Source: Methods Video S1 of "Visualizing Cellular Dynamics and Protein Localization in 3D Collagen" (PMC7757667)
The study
A methods paper describing how to embed human immune cells in a 3D fibrillar bovine collagen gel (1.7 mg/mL), film them live, track them, and later fix and stain them in place.

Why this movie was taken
It is the example of live imaging of two immune cell types sharing one gel. Mature monocyte-derived dendritic cells (green) and activated CD4 T cells (blue), isolated from a healthy human blood donor, were embedded together; the protocol labels live cells with fluorescent CellTracker dyes. Colour therefore marks cell type, not activity. The caption mentions no added stimulus such as superantigen. The protocol uses a two-photon microscope, a 20x water objective and a gel kept at 37 °C; typical settings are 13 z-planes 4 µm apart. Single panel; the collagen itself is not shown. The printed clock is minutes:seconds, from 00:00 to 29:45, about 15 s per frame over 120 frames. Scale bar (bottom left) 20 µm.

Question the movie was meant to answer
How do dendritic cells and T cells each move and change shape in a 3D collagen gel, and what contacts, if any, form between them and for how long?

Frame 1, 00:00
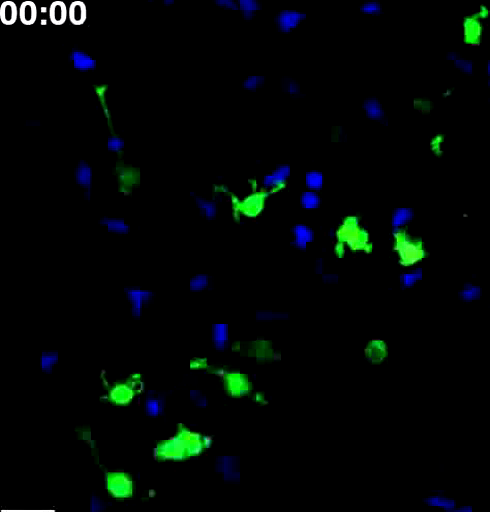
Two partners of the adaptive immune response share a fibrillar collagen gel here: mature dendritic cells, which present peptide on MHC to T cells, and activated CD4 T cells, which must touch a dendritic cell to read it. In other 3D collagen work, T cells crawl in an amoeboid way, with actin pushing the front and myosin squeezing the rear through pores, largely without needing strong adhesion. Mature dendritic cells extend and retract long actin-rich dendrites, enlarging the volume they can sample. With no antigen or superantigen mentioned, the movie probes baseline encounters: who moves, who reaches, and how long contacts last.

At the start, the dendritic cells already differ in shape. Several send branched dendrites from a compact body, one reaching roughly 30 µm; others are broad and lobed, and one is rounded and process-free. The T cells are smaller, about 8 µm across, and many are elongated or wedge-shaped, as expected of polarised, crawling cells, while a few are round.

Possible contacts exist: the central dendritic cell's dendrite tip meets an elongated T cell, and a lobed neighbour has T cells beside it at two ends. If this is a z-projection, some may merely overlap in depth. One frame cannot show movement, contact duration or signalling.

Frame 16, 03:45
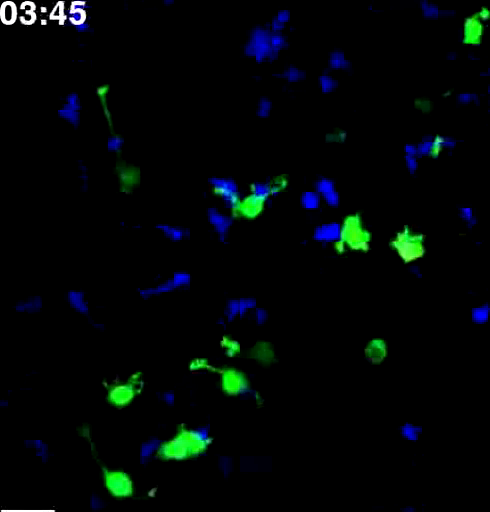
The two cell types have divided the work: T cells search, while dendritic cells stay anchored and reshape their edges. Dendritic cell bodies barely shift in 3 min 45 s, yet one T cell leaves the right-hand lobed dendritic cell and crawls about 20 µm, roughly 6 µm/min. Its thin trailing tail midway suggests a uropod, probably pulled in by myosin contraction. The T cell at that dendritic cell's other end also fades from view, so both appositions were brief.

Other contacts persist or begin. On the central dendritic cell, the T cell at the dendrite tip moves inward toward the body, as if scanning along the dendrite without letting go, while a second arrives at the opposite dendrite. Another T cell bends, advances and presses against the neighbouring lobed dendritic cell. Moving while attached fits exploratory contact better than a stable synapse, though depth overlap remains possible. Lower down, a dendritic process becomes brighter and larger, by extending or by entering the imaged volume.

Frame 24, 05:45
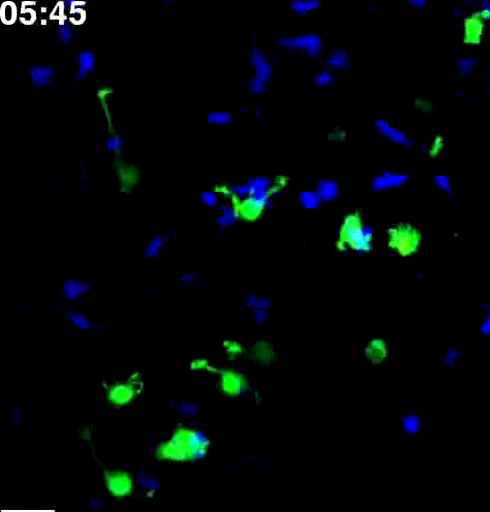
T cells keep searching by sliding across dendritic cells, and most of these contacts are mobile. The T cell pressed against the lobed dendritic cell crosses its whole width in two minutes, about 12 µm, and begins to emerge on the far side. Signal overlap is consistent with crawling over the dendritic surface, though it could pass above or below without touching. The dendritic cell hardly moves, so the T cell probably supplies the force. By the small dendritic process farther right, clustered T cells separate; two elongate and head off in diverging directions, one at roughly 10 µm/min, as expected of released, polarised cells.

Other contacts last longer. T cells still crowd between the central dendritic cell's two dendrites, and one stays at the lower lobed cell's right end. Another remains fixed beside the long upper-left dendrite, either held there or simply non-motile, since a rounded T cell pair away from any dendritic cell also barely moves. Meanwhile, the star-shaped dendritic cell, the right-hand one a T cell left earlier, replaces its broad points with short spikes and shifts its centre by about 3 µm. That is more than its neighbours move, so it may be migrating slowly while it remodels its edge.

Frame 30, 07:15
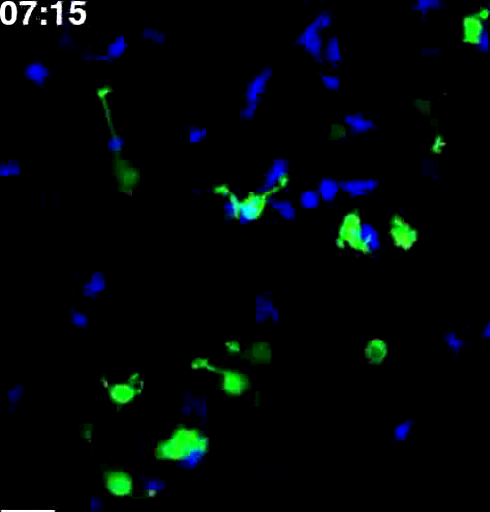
T cells keep moving while attached, using dendritic cells as surfaces to crawl along. At the central dendritic cell, one T cell slides outward along the right dendrite until it extends past the tip, while another emerges beneath that dendrite. T-cell signal also spreads over the body, by crawling or by overlap in depth. The T cell I described as staying at the lower lobed cell's right end now slips about 7 µm around to its underside, so that contact is mobile too.

The T cell crossing the other lobed dendritic cell instead rounds up and lingers at its far flank. Adhesion probably slows its release, but this alone does not show a synapse.

The faster free T cells travel about 8 µm/min; one of them reaches the rounded pair, which still does not move. That contrast suggests differences in polarity between T cells rather than a gel that blocks movement everywhere. Indeed, a round T cell at lower right elongates and starts to shift. Most dendritic cell bodies stay put, but the star-shaped one draws in some spikes and drifts another 2–3 µm in 90 seconds.

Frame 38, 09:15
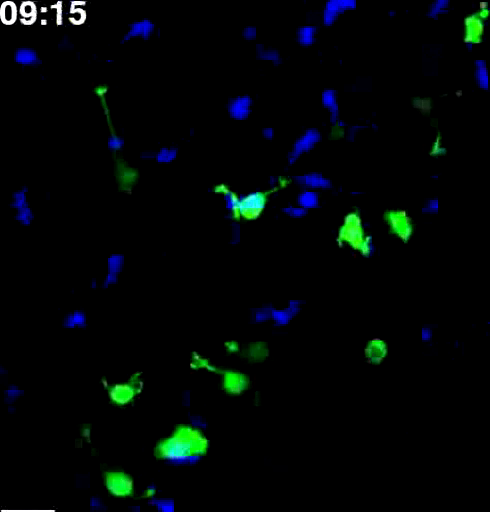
T cells are now letting go of dendritic cells, and one contact site is soon approached again. At the central dendritic cell, the T cell that slid outward along the right dendrite pulls free and crawls about 15 µm away, roughly 8 µm/min, with its tail the last part near the tip. The dendrite stays in place, so the T cell probably broke the adhesion itself. Meanwhile an elongated T cell crawls some 16 µm toward that same tip, passing a round neighbour that stays put. Its identity is uncertain: the free T cell that reached the rounded pair merged in outline with one member, and only one elongated cell came out. Either the traveller moved on while the round cell left the imaged depth, or the round cell polarised.

The T cell lingering at the lobed dendritic cell's flank dwindles to a sliver, probably leaving in depth, so that pause was not a lasting synapse. The lower-right T cell also vanishes after elongating.

Other contacts persist: T-cell signal remains over the central body, one T cell spreads farther along the lower lobed cell's underside, and the long upper-left dendrite keeps its immobile T cell. The star-shaped dendritic cell smooths into a wedge and drifts about 4 µm, near 2 µm/min, while the other bodies stay anchored.

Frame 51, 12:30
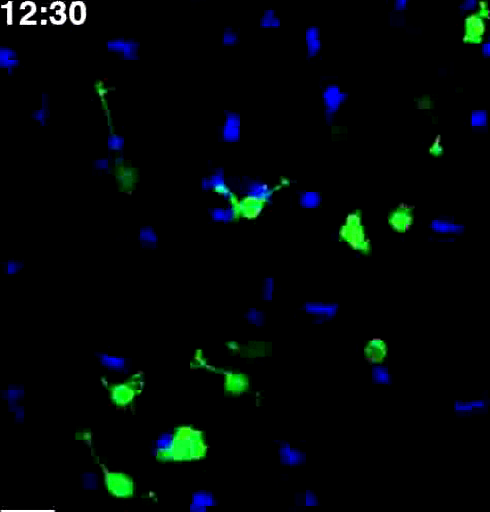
T cells keep renewing and moving their contacts, so the central dendritic cell works as a busy search surface. The T cell approaching its right dendrite touches the tip by 10:00 and crawls inward at close to free speed. By 10:45 its outline merges with a T cell that has shifted from the body to the dendrite's base. Their combined signal then falls to about one cell's worth by 12:15, so one probably leaves in depth, and the compact cell still at the base could be either. The other T-cell signal once over the body moves onto the opposite dendrite and flank, so what persists there is the site's occupancy, probably not one lasting synapse.

The released T cell reaches a faint dendritic cell fragment, turns sharply and leaves with its tail last. Another skims the star-shaped dendritic cell for about a minute, then departs. A third crosses the base of the long dendrite without stirring the immobile T cell there. At the lower lobed cell, the T cell appears to move from the underside to the upper left flank. These mobile contacts fit scanning without an antigen stop signal; in lymph nodes most T cell–dendritic cell contacts last 3–5 minutes (PMC3530030).

Most dendritic bodies remain anchored, while the star-shaped cell rounds up with fine spikes and drifts about 2 µm. The lower-left cell's thin dendrite becomes clearer, by growth or a depth shift.

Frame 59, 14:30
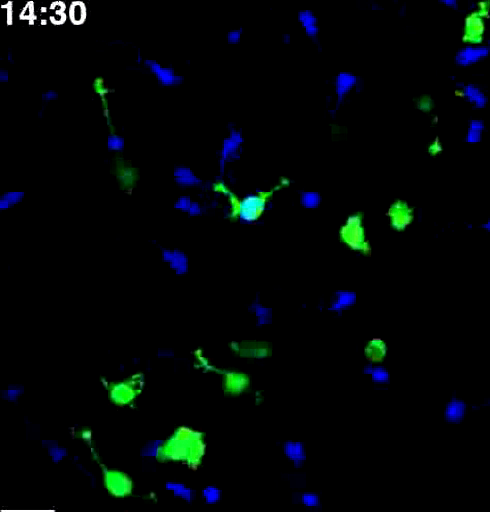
T cells clear one side of the central dendritic cell while its other side gains closer contact. Three T cells leave the left dendrite and flank within about a minute. Two crawl some 10–12 µm away, roughly 5–6 µm/min, and the flank cell's thin tail is last to detach, so rear adhesion probably limits release. The third climbs off the dendrite tip, trailing a tail toward it, and runs into a T cell coming the other way until the two can no longer be told apart.

Meanwhile the T cell at the right dendrite's base moves about 7 µm onto the body, its signal progressively covering it. That fits spreading over the surface, but passing above or below would look alike. It stays on while the left-side contacts end; whether it becomes an arrest is open.

The lower lobed cell's T cell dims and slips outward, probably detaching or leaving in depth. A round T cell has settled within about 2 µm of the round dendritic cell and hardly moves. Most dendritic bodies stay anchored; the star-shaped cell regrows broader points and drifts on by 1–2 µm, and the long dendrite's T cell remains immobile.

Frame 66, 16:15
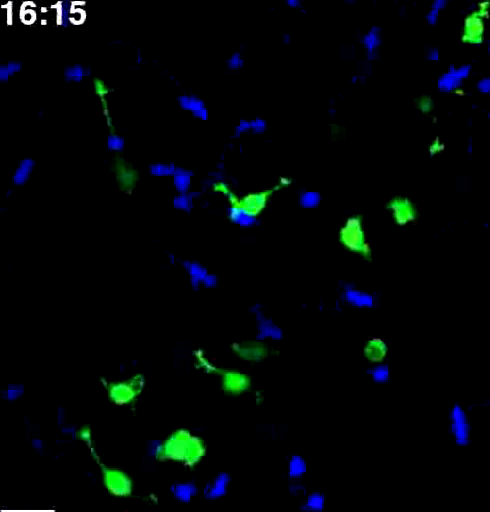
The T cell on the central dendritic cell does not arrest. It keeps crawling while attached, so this contact is still mobile. It clears the body, emerges along the underside by 15:30, then slips around to the opposite dendrite's base, about 6 µm in all. That is roughly half the usual free speed, so adhesion may be slowing it. Following the cell's outline supports crawling over the surface rather than passing by at another depth. Contact has lasted at least about 6 minutes, whichever of the two cells that merged at the right dendrite this is, and still fits scanning.

One T cell comes out of the meeting above the left dendrite tip, probably the one that climbed off, and travels on at about 6 µm/min before turning away. Its partner is no longer visible. A faint line toward the tip stays unchanged as the cell moves on, so it is probably image residue rather than a membrane tether. The two other departed T cells linger nearby in a cluster without returning.

At lower right, a rounded T cell elongates to about 14 µm and shifts, so T-cell polarity can switch on within minutes. Most dendritic cells stay anchored, but the star-shaped one broadens its lobes and drifts about 2 µm.

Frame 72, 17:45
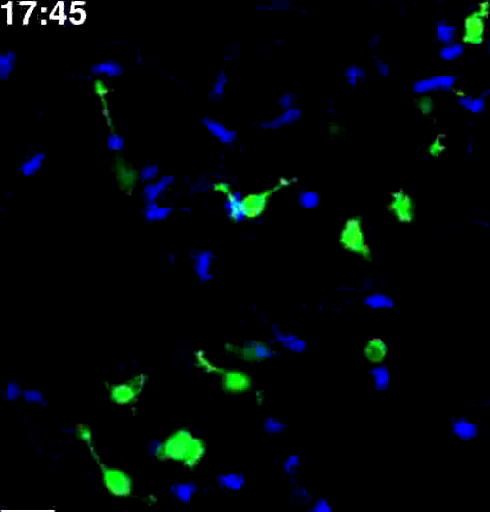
The central dendritic cell still holds its T cell, now at least 7–8 minutes into contact. The T cell leaves the underside and wraps into the notch between the left dendrite and the body, moving only about 5 µm. Its elongating outline follows the dendritic surface, so slow crawling fits better than full arrest, though adhesion is probably strengthening or the notch is confining it.

T cells that left earlier keep searching. The cluster travels about 9 µm, roughly 6 µm/min, toward the faint dendritic cell body. Two other free T cells cover about 11–13 µm each, one with a broad front and narrow rear.

At a dim dendritic cell lower down, T-cell signal appears over the body by 17:15, through a new contact or overlap in depth. Beside the round dendritic cell, the T cell that has sat almost still for over five minutes begins to stretch away from it, so that long apposition is ending. At lower right, an elongated T cell rounds up, so polarity can also be lost within a minute. Most dendritic bodies stay anchored; the star-shaped one regrows spikes while drifting 1–2 µm.

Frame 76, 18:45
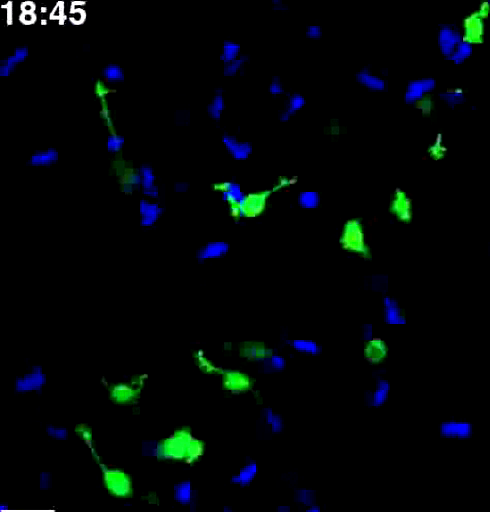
The T cell on the central dendritic cell is still in contact after at least 8–9 minutes, but it keeps crawling. It squeezes up through the notch and slides about 5 µm onto the left dendrite, uncovering the dendrite's base as it clears. The T cell narrows to fit between dendrite and body, so confinement and adhesion probably both slow it. Continued progress argues against an arrested synapse, though the dye cannot report signalling.

Other encounters turn over faster. T-cell signal moves off the dim lower dendritic cell and a T cell appears at its edge, so that overlap lasted under two minutes. Beside the round dendritic cell, the T cell that had rested there elongates and crawls about 6 µm away, so its long stay was reversible. One member of the wandering cluster seems to reach the faint upper-left body, while another free T cell approaches the central dendritic cell at about 9 µm/min. Two T cells that had met above it separate, fitting passing contact.

The lower-right T cell elongates again, so its loss of polarity was reversible. Dendritic bodies hardly move; the star-shaped one smooths its spikes, and the lobed neighbour has drawn its lobes into a tapered body about a third smaller in outline than at the start.

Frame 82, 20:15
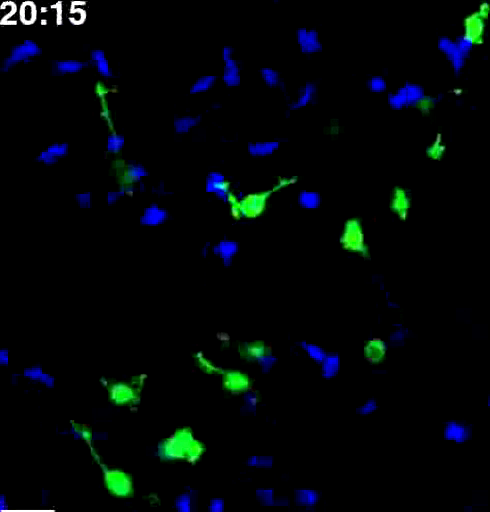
The long-followed T cell scans the central dendritic cell to its end: it crawls about 7 µm outward along the left dendrite, overlaps the tip from 19:30, and by 20:15 most of its body lies beyond it, still touching. It was slow around the body and in the notch but now moves at roughly 5 µm/min, near free speed. This supports confinement or adhesion as a temporary brake, and a contact of at least about 10 minutes without arrest.

Elsewhere, contacts renew. At the upper-right dendritic cell, two T cells have joined into a V, and one has touched its corner since 19:00. A cluster member presses against the faint upper-left body, the T cell at the dim lower dendritic cell's edge slides closer against it, and T-cell signal appears at the lower-left dendrite's tip, though depth overlap could mimic these. Neither free T cell near the central dendritic cell shows attraction: the one approaching from above passes by, and one below stalls short of it and rounds up.

Free T cells crawl at about 3–7 µm/min, while the lower-right one loses its elongation again. Most dendritic bodies stay anchored, the star-shaped one drifts 1–2 µm, and the long dendrite's T cell remains immobile.

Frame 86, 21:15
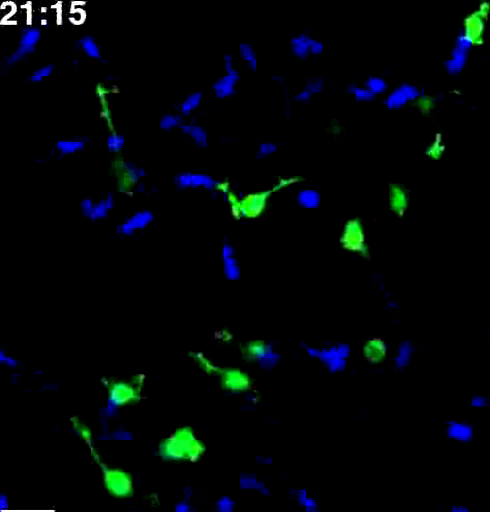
The long-followed T cell is ending its scan of the central dendritic cell: it stretches off the left dendrite tip while its rear stays behind. Its front advances about 11 µm in one minute while its rear clears the tip and ends just beside it, drawing the cell out to roughly 14 µm. Fast front and late rear suggest that actin-driven protrusion outpaces de-adhesion at the back. After at least about 11 minutes, this contact ends by crawling away, which fits prolonged scanning rather than arrest. The dendrite barely bends, so the T cell probably does the pulling.

Other contacts turn over. T-cell signal disappears from the lower-left dendrite tip and appears against the underside of the spiky dendritic cell above, possibly the same cell. At the upper-right dendritic cell, the two joined T cells swing from a V into a single line, the inner one keeping its end attached, so T cells rearrange against each other without that contact breaking. Below the central dendritic cell, a compact T cell elongates and moves about 5 µm away, again showing no attraction.

Most dendritic bodies remain anchored, the star-shaped one narrows and drifts about 1 µm, and the long dendrite's T cell stays immobile.

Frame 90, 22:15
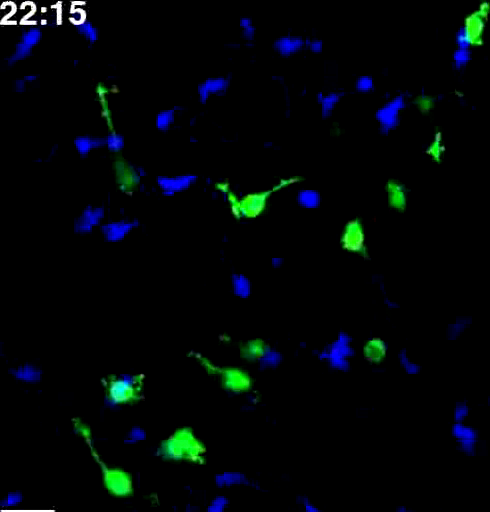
The long-followed T cell completes its release from the central dendritic cell and immediately resumes free migration. Its rear separates from the left dendrite tip by 21:30 and the cell crawls away at about 7 µm/min, so at least 11 minutes of contact left its motility intact. For now, the central dendritic cell has no obvious attached T cell, and its dendrites have not retracted.

The spiky dendritic cell becomes the busier site. T-cell signal spreads from its underside across the body to the upper edge, consistent with a T cell crawling over it, or passing at another depth.

Beside the long dendrite, a free T cell advances about 5 µm and extends a thin process that reaches the immobile T cell by 22:15. This is probably exploratory protrusion, as the resting cell does not respond. At the upper-right dendritic cell, a waist appears between the two joined T cells while the inner one stays attached. Below the central dendritic cell, the departing T cell travels about 9 µm and becomes more compact, its thin tail fading. Most dendritic bodies remain anchored, while the star-shaped one drifts about 2 µm.

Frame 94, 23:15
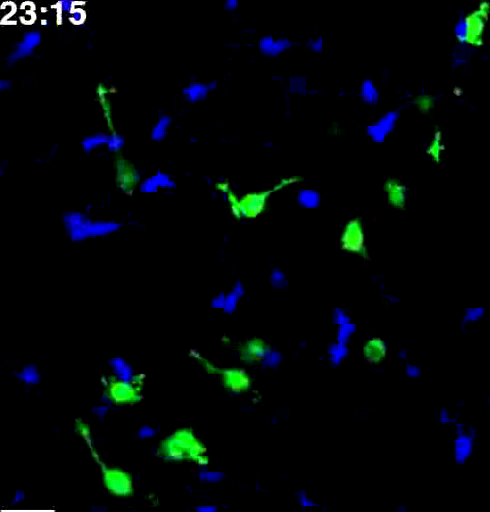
T cells go straight from one dendritic cell to the next, so a finished scan leads back into search. The long-followed T cell, free for under a minute, crawls about 7 µm to the faint body of the long-dendrite cell; only a narrow gap remains by 23:00, when its front begins reshaping. Actual contact is not yet clear.

On the spiky dendritic cell, T-cell signal clears the body by 22:45 and a T cell emerges beyond the upper edge, still touching. That crossing took about two minutes, too brief for a stable synapse, though passage at another depth remains possible. At the upper-right dendritic cell, the outer of the two T cells fades, probably leaving in depth, while the inner one stays and spreads along the dendritic cell's side.

The T cell reaching toward the immobile one shifts its body into its process, making a broader link without rousing its neighbour. Two other T cells meet and become indistinguishable. Most dendritic bodies stay anchored, the star-shaped one edges on by about 1 µm, and the central one remains apparently unoccupied with its dendrites still extended.

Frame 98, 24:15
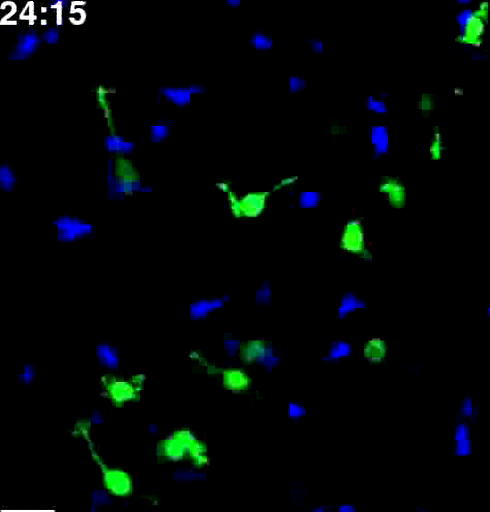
The long-followed T cell starts a second scan about two minutes after leaving the central dendritic cell, so its long first contact did not use up its search. By 23:45 its front reaches the lower edge of the faint long-dendrite cell. It then draws in behind and spreads under the body toward the far flank, advancing about 12 µm with a thin tail last. Its signal dims as it overlaps that faint cell, probably because both lie deeper, which favours real contact over passing above.

On that cell's dendrite, the visiting T cell pulls its rear up to the immobile one, and T-cell signal emerges across the dendrite. The visitor probably climbed over, although the resting cell may have shifted.

Elsewhere, the spiky dendritic cell's T cell detaches and moves about 7 µm away, and the two merged T cells near the round dendritic cell separate. The upper-right T cell slides about 4 µm while still attached. Most dendritic bodies stay anchored, while the star-shaped one rounds out again and keeps drifting slowly.

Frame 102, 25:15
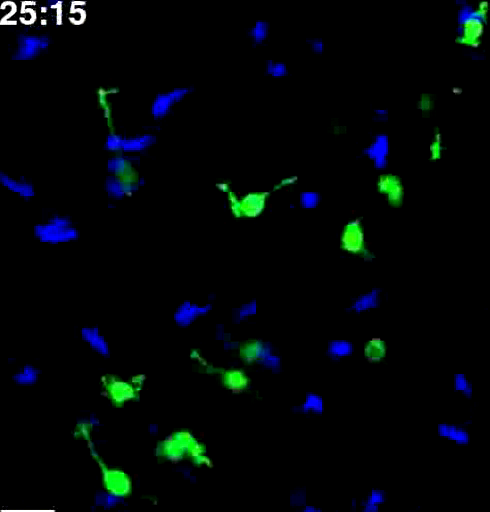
The T cells now crowd onto the long-dendrite cell, which takes over as the busiest contact site while the central dendritic cell stays unoccupied. The long-followed T cell withdraws its thin tail by 24:30 and settles along the faint body's flank. T-cell signal then strengthens higher on that flank, forming two lobes by 25:15. The cell is probably crawling up the surface, though a second T cell descending from the dendrite would look similar.

At the dendrite, another free T cell elongates, crawls about 9 µm and joins the T cells already there by 25:00, its narrow rear drawn in last. Chance encounter explains this as well as attraction, since neighbouring free cells move at 6–9 µm/min in other directions.

The upper-right T cell, attached for about six minutes, extends across its dendritic cell without letting go. The T cell beside the round dendritic cell rounds up and stalls, without visible contact. Most dendritic bodies remain anchored; the star-shaped one drifts about 2 µm.

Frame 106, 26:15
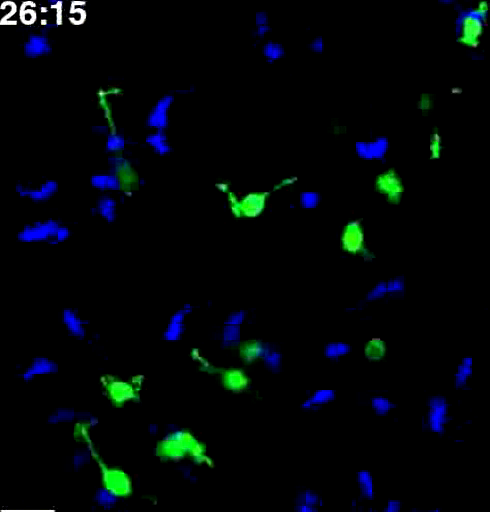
T cells now disperse from the long-dendrite cell, so its crowding was transient. The two lobes on its flank resolve into separate T cells, so my reading of one cell crawling up the surface was probably wrong. One emerges below the body from 25:30 and is clear of it by 26:15. The other dims over the upper flank and extends outward at mid-height, still touching. If the leaver is the long-followed cell, its second scan lasted only about two minutes, though identity is uncertain after the overlap.

On the dendrite, the recent visitor pulls away by 25:45, leaving a briefly visible thin link, and moves about 9 µm off after roughly a minute. The immobile T cell stays put, so being touched neither mobilises it nor holds the visitor.

Not every contact is brief. One T cell has kept to the dim lower dendritic cell's near edge for about seven minutes, while another reaches its upper edge, where depth overlap is possible. The upper-right T cell has also been attached for about seven. Most dendritic cells stay anchored; the star-shaped one becomes more compact and spiky and drifts about 1 µm.

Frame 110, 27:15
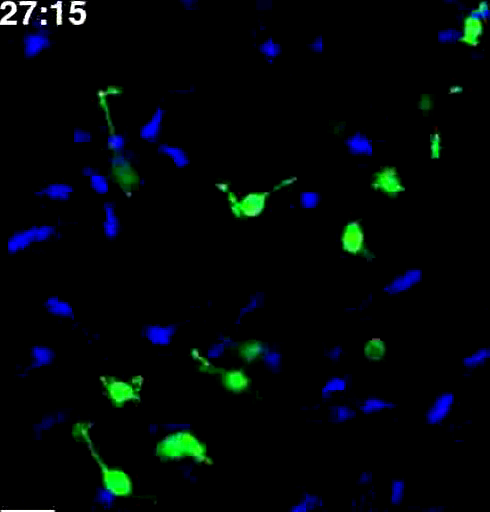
T cells finish letting go of the long-dendrite cell's flank, and this release looks different from earlier ones. The remaining flank T cell withdraws its contacting end by 26:45 and rounds up, then re-elongates along a new axis, moving only about 3 µm. It probably lost adhesion first and is repolarising before crawling on. Its companion below stretches to about 13 µm with a narrow rear and travels 4–5 µm. Whichever is the long-followed cell, its second scan ended without arrest. Beside the dendrite, two free T cells slide apart about 5–7 µm each, while the immobile one stays put.

At the dim lower dendritic cell, T-cell signal on the upper edge divides: a thin remnant trails away while a larger part moves toward the neighbouring dendrite, either one stretched cell or two overlapping. At the upper-right dendritic cell, T-cell signal now sits on opposite sides, so the roughly eight-minute contact I followed may involve two cells. Most dendritic cells stay anchored, the star-shaped one drifts 1–2 µm, and the central one remains unoccupied.

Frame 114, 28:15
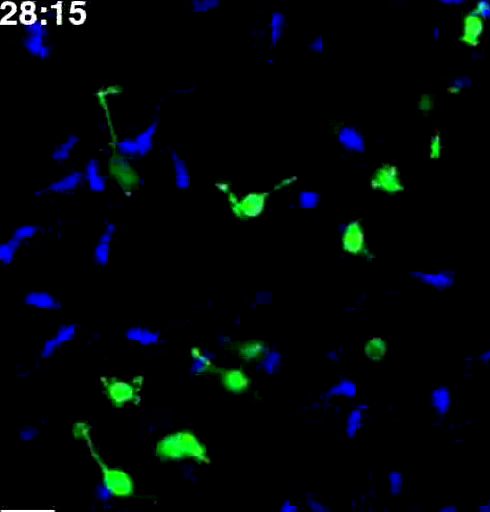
T cells are now leaving the long dendrite too, including the site where one had sat almost throughout. From 27:45, T-cell signal slides off the dendrite, about 5 µm, until it meets a free T cell; another T cell on the opposite side elongates and moves about 7 µm away. Overlaps blur identities, but my claim that touch never mobilises the resting cell is no longer secure.

Two free T cells show how they probably thread the gel. The one below the faint body pushes out a small front lobe, becomes waisted, then moves its bulk forward, leaving a thin rear (about 10 µm in a minute), as expected when squeezing through a pore. At lower left, another forks into two fronts and keeps one, probably testing alternative paths.

Contacts still turn over: a T cell reaches the dendrite beside the dim dendritic cell by 27:45, while the upper-right dendritic cell loses one of its two T-cell signals. Most dendritic cells stay anchored as the star-shaped one continues its slow drift.

